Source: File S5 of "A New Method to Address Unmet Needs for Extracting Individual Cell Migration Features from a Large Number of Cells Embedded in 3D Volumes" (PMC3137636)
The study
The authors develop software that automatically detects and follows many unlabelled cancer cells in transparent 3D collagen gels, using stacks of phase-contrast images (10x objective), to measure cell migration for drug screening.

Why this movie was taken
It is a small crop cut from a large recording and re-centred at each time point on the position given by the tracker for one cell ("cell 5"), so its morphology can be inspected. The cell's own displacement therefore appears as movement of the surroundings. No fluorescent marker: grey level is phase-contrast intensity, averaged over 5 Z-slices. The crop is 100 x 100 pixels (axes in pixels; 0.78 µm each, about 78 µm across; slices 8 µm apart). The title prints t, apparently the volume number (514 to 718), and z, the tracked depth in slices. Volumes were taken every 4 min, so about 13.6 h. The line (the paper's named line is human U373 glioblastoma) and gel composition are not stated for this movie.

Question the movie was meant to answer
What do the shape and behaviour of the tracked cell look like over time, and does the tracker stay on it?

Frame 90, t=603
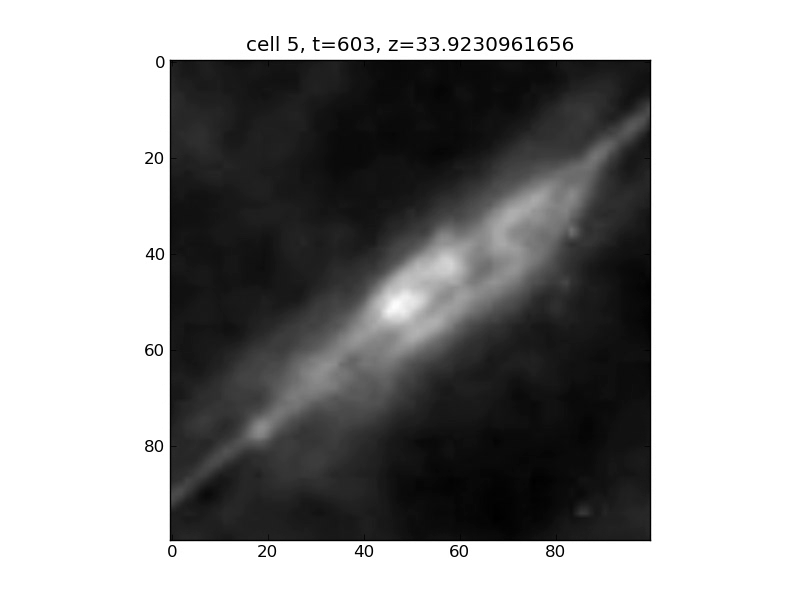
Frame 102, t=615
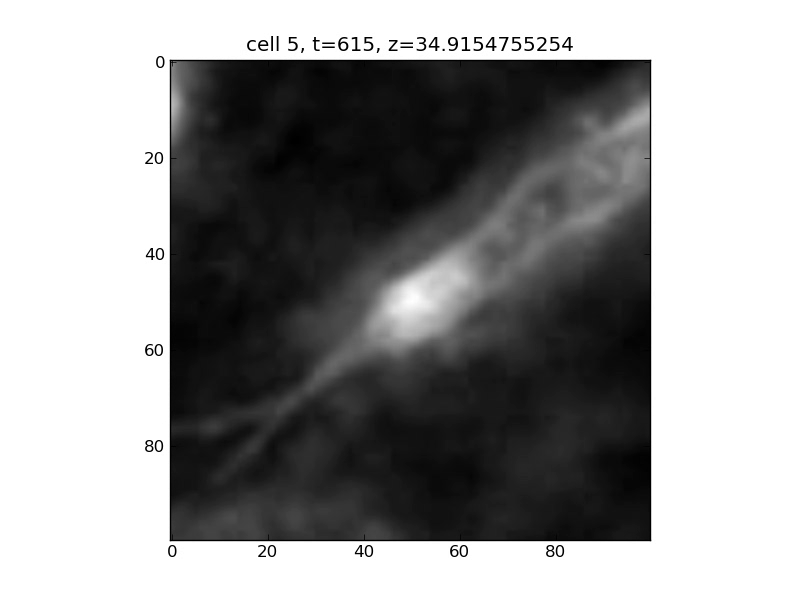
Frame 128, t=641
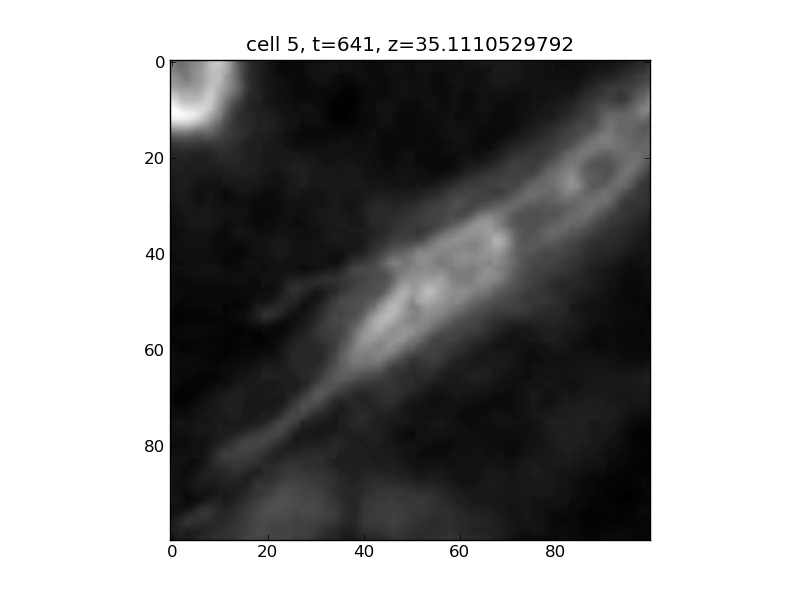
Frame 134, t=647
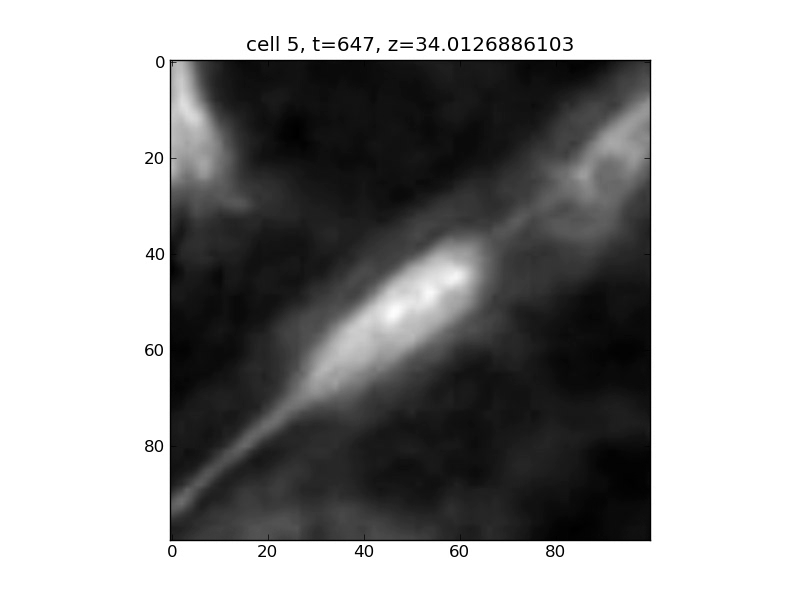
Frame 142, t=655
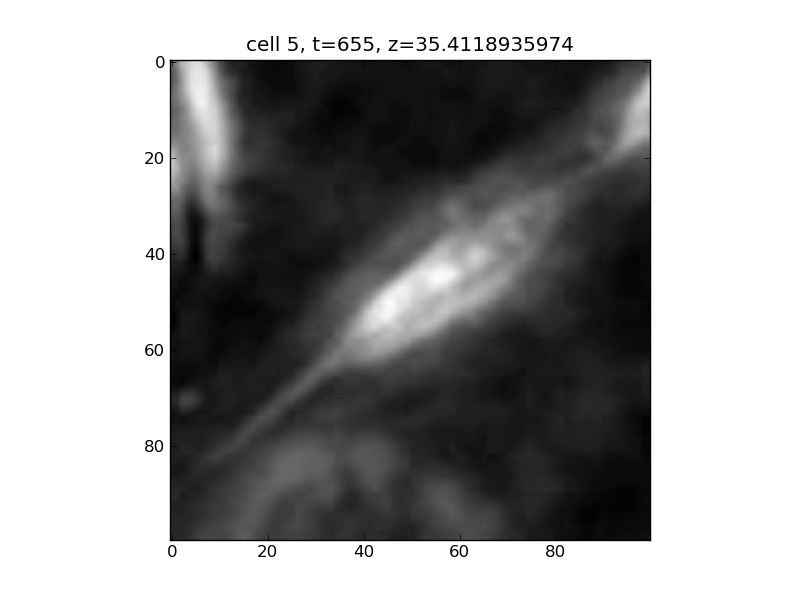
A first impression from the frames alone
One spindle outline becomes two aligned bodies joined by a strand, with no visible rounding. Seen: one outline becomes two-lobed, a waist deepens, and by frames 134-142 two tapered bodies are joined only by a thin strand. The rear body carries the earlier outline. Established: elongated cells in 3D collagen can divide along their long axis without rounding fully (PMC4872764). Inference: the candidates are non-rounding division, two cells that had overlapped, or one cell pulling its cytoplasm into two masses. The split develops over hours. That is slow for cytokinesis, which slightly favours overlap or slow partition. Any of the three would make this one track biologically ambiguous.

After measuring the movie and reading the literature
A "single" spindle cell may be two cells
In one movie, a long spindle-shaped cell seems to split in two without rounding up; two cells lying along the same line and sliding apart is the likeliest reading, but an elongated division or one cell shifting its contents cannot be excluded.

The decisive tests cannot be run: the file has no nuclei, membranes or single slices. What follows rests on one event in one movie and one similar episode in another.

The event is real. Up to frame 89 the crop shows one spindle. At frame 90 a compact bright mass stands out in its middle; by 100-101 a front lobe is bright, and by 133-142 two tapered bodies are joined by a strand. Against a fixed optical speck, the outline shifts forward 12-18 px and keeps its length, while the brightest point moves 39 px in 44 min. Part of that is a hop between two lobes, not one body travelling. The object never rounds: its aspect ratio stays above 2.1.

Whether this is a division is another matter. Two foci with a gap appear in 9 of 30 frames at the start, hours before the split. Tracked depth rises by about three slices just before the bright mass appears, so a different slab is averaged. Separation is slow, about 170 min to a clear gap, and contact is renewed as late as frame 196. In File S6, two separate round bodies are followed by one smooth outline and then by two aligned bodies, so one outline in such a projection may hold two cells.

Several measurements go against this. None of 30 frames between 31 and 60 shows the two-lobed signal, and frames 90-101 show it in only 2 of 12. Slabs at the same depth in frames 82-86 lack the mass, so depth is not the whole cause. In S6 the bodies were not followed through the merged stage. File S7 never gives the signal (0 of 429 frames), but its cell is round, so it is a weak control.

I favour two cells already on one axis and sliding apart (about 60%). Elongated division, known in other lines in collagen, and one cell whose bulk moves ahead are each about 20%.

The authors describe this class of event: joined cells are followed by one tracker, which stays with one of them on parting (Fig. 4). They present File S5 as the successful tracking of an elongated cell. Yet the crop jumps 26.6 px at frame 102, the largest of 204 steps, as it settles on the front body. The useful outcome is a caution for this one track: its shape and speed may mix two cells before frame 102 with one afterwards. Biologically it is probably ordinary.

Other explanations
Elongated, non-rounding division (about 20%). For: known in other lines in 3D collagen (PMC4872764); smooth single outline at 88-89; no valley <0.8 in frames 31-60; two similar bodies later. Against: about 170 min from first mass to clear gap is slow for cytokinesis (established knowledge; inference); early foci; depth change coincides. Test needed and not possible: chromatin or nuclei.
One cell whose soma moves ahead and leaves trailing cytoplasm (about 20%). For: outline length is constant while the bright peak shifts; a strand joins the bodies. Against: the rear body stays broad and textured and comes back as late as frame 196; the bright peak hops between lobes rather than gliding all the way. Test needed and not possible: membrane continuity.
Pure focus artefact: rejected as sole cause by the same-depth comparison, but it probably contributes to the sudden look at frame 90. The bright mass itself might be an optical spot where elongated cells touch, as in the paper's Fig. 7 (untested).

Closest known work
PMC3137636 (opened): same recording; joined cells followed as one and later parting, described generically; left as new is only that File S5 itself seems to contain such a case. PMC4872764 (opened, passages): cells that stay elongated through mitosis in 3D collagen, >75% of HT1080 by aspect ratio >1.1, with chromatin label and undelayed mitosis; differs in line, labelling and speed. PMC7887597 (search abstract only, not opened): mitotic elongation of cancer cells in collagen. Other searches gave nothing closer.

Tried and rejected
Background registration alone as ruler: drifted against the optical speck after frame 89, replaced by a check. First automated speck check hit its search limits. First axis direction had the wrong sign, redone in a check. Brightness comparison between frames: rejected, display is autoscaled. Reading the 30 um peak shift as movement of one body: rejected, because of the hop between frames 99 and 100. Wide-field S2 as a test of parting cells: too coarse.

